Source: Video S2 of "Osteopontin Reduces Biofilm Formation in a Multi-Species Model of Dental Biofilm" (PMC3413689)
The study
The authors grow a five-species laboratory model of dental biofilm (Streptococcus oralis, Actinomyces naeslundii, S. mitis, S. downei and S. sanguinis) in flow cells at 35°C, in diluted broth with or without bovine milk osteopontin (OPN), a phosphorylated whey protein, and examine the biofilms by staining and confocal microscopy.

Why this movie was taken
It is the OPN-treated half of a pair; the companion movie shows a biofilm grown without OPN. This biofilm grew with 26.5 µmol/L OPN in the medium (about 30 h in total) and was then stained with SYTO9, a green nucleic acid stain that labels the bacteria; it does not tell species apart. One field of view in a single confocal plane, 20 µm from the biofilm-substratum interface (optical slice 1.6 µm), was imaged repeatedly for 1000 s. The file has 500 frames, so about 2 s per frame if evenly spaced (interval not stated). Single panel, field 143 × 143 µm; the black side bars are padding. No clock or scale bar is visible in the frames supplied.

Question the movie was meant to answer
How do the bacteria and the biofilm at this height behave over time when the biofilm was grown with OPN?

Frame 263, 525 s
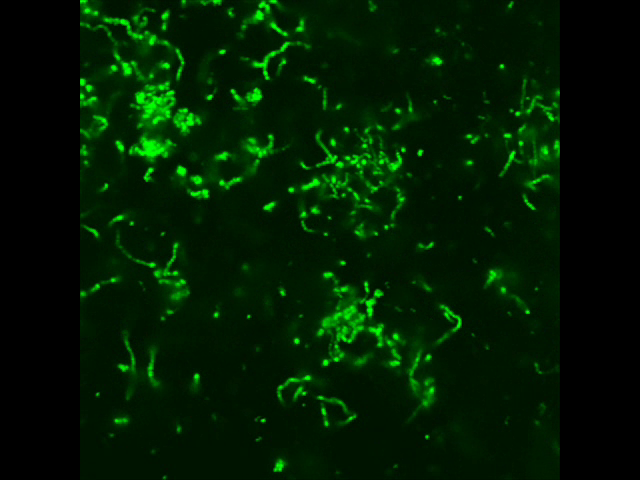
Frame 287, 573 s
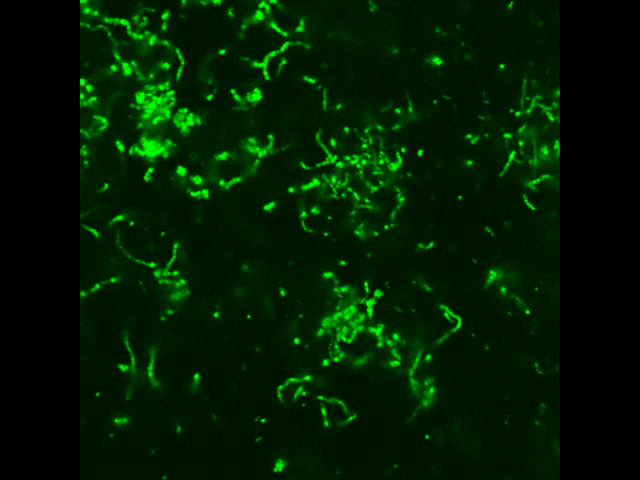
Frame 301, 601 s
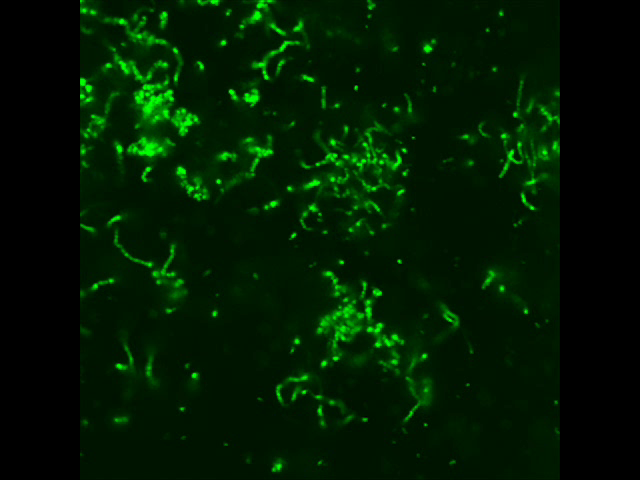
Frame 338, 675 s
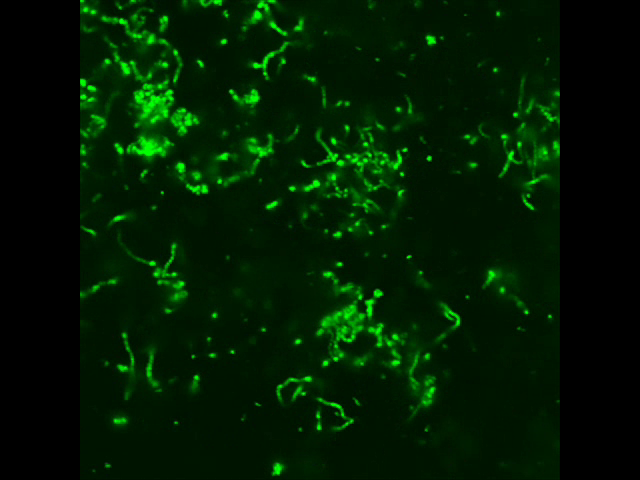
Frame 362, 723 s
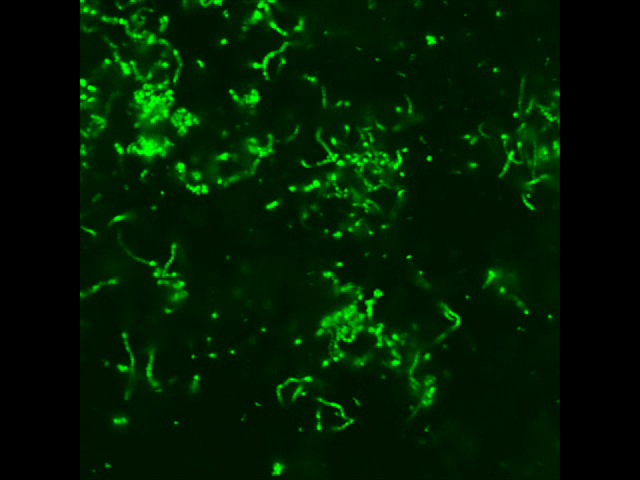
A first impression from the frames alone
A visiting chain may have left a captured remnant: a short comma-shaped cell group appears and stays. Frames: this gap is empty of bright objects in the panels up to 485 s. A curved chain over 10 µm long is there at 513 s, and a haze with a few sharp cells at 525 s. A short bright piece is present at 599 s, and a comma-shaped group stays nearby from 601 s to the end, while almost all other loose cells exchange. By eye it wanders about 4 µm in total, with a step of roughly 2 µm between 800 and 828 s, and then keeps a new spot. The notes left open whether the chain drifted off. Inference: a drifting or swinging chain was caught on a hidden chain or matrix strand, and most of it now lies outside the slice. That would be an attachment event in a biofilm grown with OPN, so residual capture would go on beside loss. It could also be a different object, or the free end of a chain that was always tethered below.

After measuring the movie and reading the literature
Bent bacterial chain enters slice, pieces stay
In one spot of one loosened dental biofilm, a bent chain of bacteria appeared in an empty gap and two small bright pieces, probably parts of that chain, stayed there for the remaining seven minutes.

A biofilm grown with osteopontin is open at 20 µm height, with chains and clumps of bacteria separated by gaps. The first reader saw a long chain visit one gap, a comma-shaped group remain, and asked whether the chain had been captured.

What cannot be tested comes first. There is one event, in one movie, in a single plane. The movie without osteopontin is a packed lawn with no such gap, so nothing here can be credited to osteopontin. No z-stack shows what holds the pieces or whether they are joined.

The event itself is real. The movie has only 30 distinct scans about 33 s apart. The comma's place is dark in 15 of 15 scans before 550 s and bright in 14 of 14 from 601 s. The chain is sharp in one scan, 13 µm from end to end, and in the next its middle is blurred with one end still sharp. Two pieces then stay, not one: the comma and a dot about 10 µm away, which the reader missed.

Do they belong to one chain? Their y-steps agree (r = 0.83): the comma is the dot's best partner among 108 other tracks, and 5 of 152 pairs at that spacing, this one included, do as well. Other measurements do not help or go against it. Their x-steps are unrelated, the comma ranks second when both axes are used, their separation is no steadier than that of many pairs, and no link is visible between them. I put a shared chain at 75%, mainly on the order of events and place.

Was it caught or already held? One scan before the chain is sharp, a faint arc lies on its course, well above the same site earlier and constant through the held frames. But 3.7% of other dark positions in that scan score as high. The arc hints that the chain was there, out of focus, before 501 s, which is the reader's own refuter; it does not prove it. Swinging in from a hidden anchor and fresh capture remain close to even.

Focus drift is real, with a cycle of about 300 s, but empty and filled periods each span about a cycle or more, so it is not the sole cause.

The paper reports only lower stability and higher mobility; its static figures show bent chains to be ordinary and none plots this movie. Held yet moving bacteria are known at smaller scale. This is one modest example. Repeated shallow z-stacks every few seconds, with and without osteopontin, would decide it.

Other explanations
1. Already tethered chain swinging or loosening into the slice (about 40% overall). For: faint arc in the same place one scan earlier and lasting shared y-motion. Against: that faint arc is matched by 3.7% of other dark positions; nothing seen in scans 0-9.
2. Newly drifted chain that was caught (about 35%). For: no trace in scans 0-9, then it stays. Against: if the faint arc is real, it was in place at least one scan before.
3. Dot and/or comma unrelated to the chain (about 20%). For: no correlation in x, ordinary separation steadiness, no link, and persistence is common (134 of 257 bright peaks could be followed through scans 16-29). Against: timing, place and y-step coupling.
4. Focus or stage drift alone (<5%). A real drift cycle of about 300 s exists, but the site is empty in all of scans 0-9 and filled in all of 16-29, about 1 and 1.5 cycles.
5. Codec ghost for the faint arc (<5%): constant through the hold.

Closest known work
Nearest opened: PMC3413689 (source; same movie): general rise in mobility; not this chain. What is left as new is one description of one event.
PMC5646589 (opened, keyword passages): OPN lowers adhesion of Gram-positive cells under flow; initial attachment to surfaces, not chains in a grown biofilm in the passages seen.
PMC5491521 (opened, keyword passages): adhering bacteria, including streptococci, are held by tethers that detach and re-attach and so still move; there single cells on glass with nanometre motion, here a micrometre-scale chain.
Search summaries only, not opened: PMC6274349 (E. coli filaments keep position under flow), PMC13534694 (STEC chains resist detachment), PMC4538384 (moving flocs adhere and shear into streamers).

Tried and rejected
Global drift: registered; two stable references have y-step r of -0.19 to 0.19 with the pieces.
Focus cycling as sole cause: rejected.
Codec ghost: rejected.
Steady separation as evidence of a link: dropped, not distinctive. My first draft used it.
'7 SD' for the faint arc: dropped as a measure of confidence; it uses 10 scans at one place, and the spatial null gives 3.7%.
Haze or bright path as a link: not found.
Field census, 9 arrivals and 11 losses at threshold 100: dot and comma are among the arrivals at thresholds 70-160, but many other sites are moving edges or change with threshold, so it gives no capture rate.

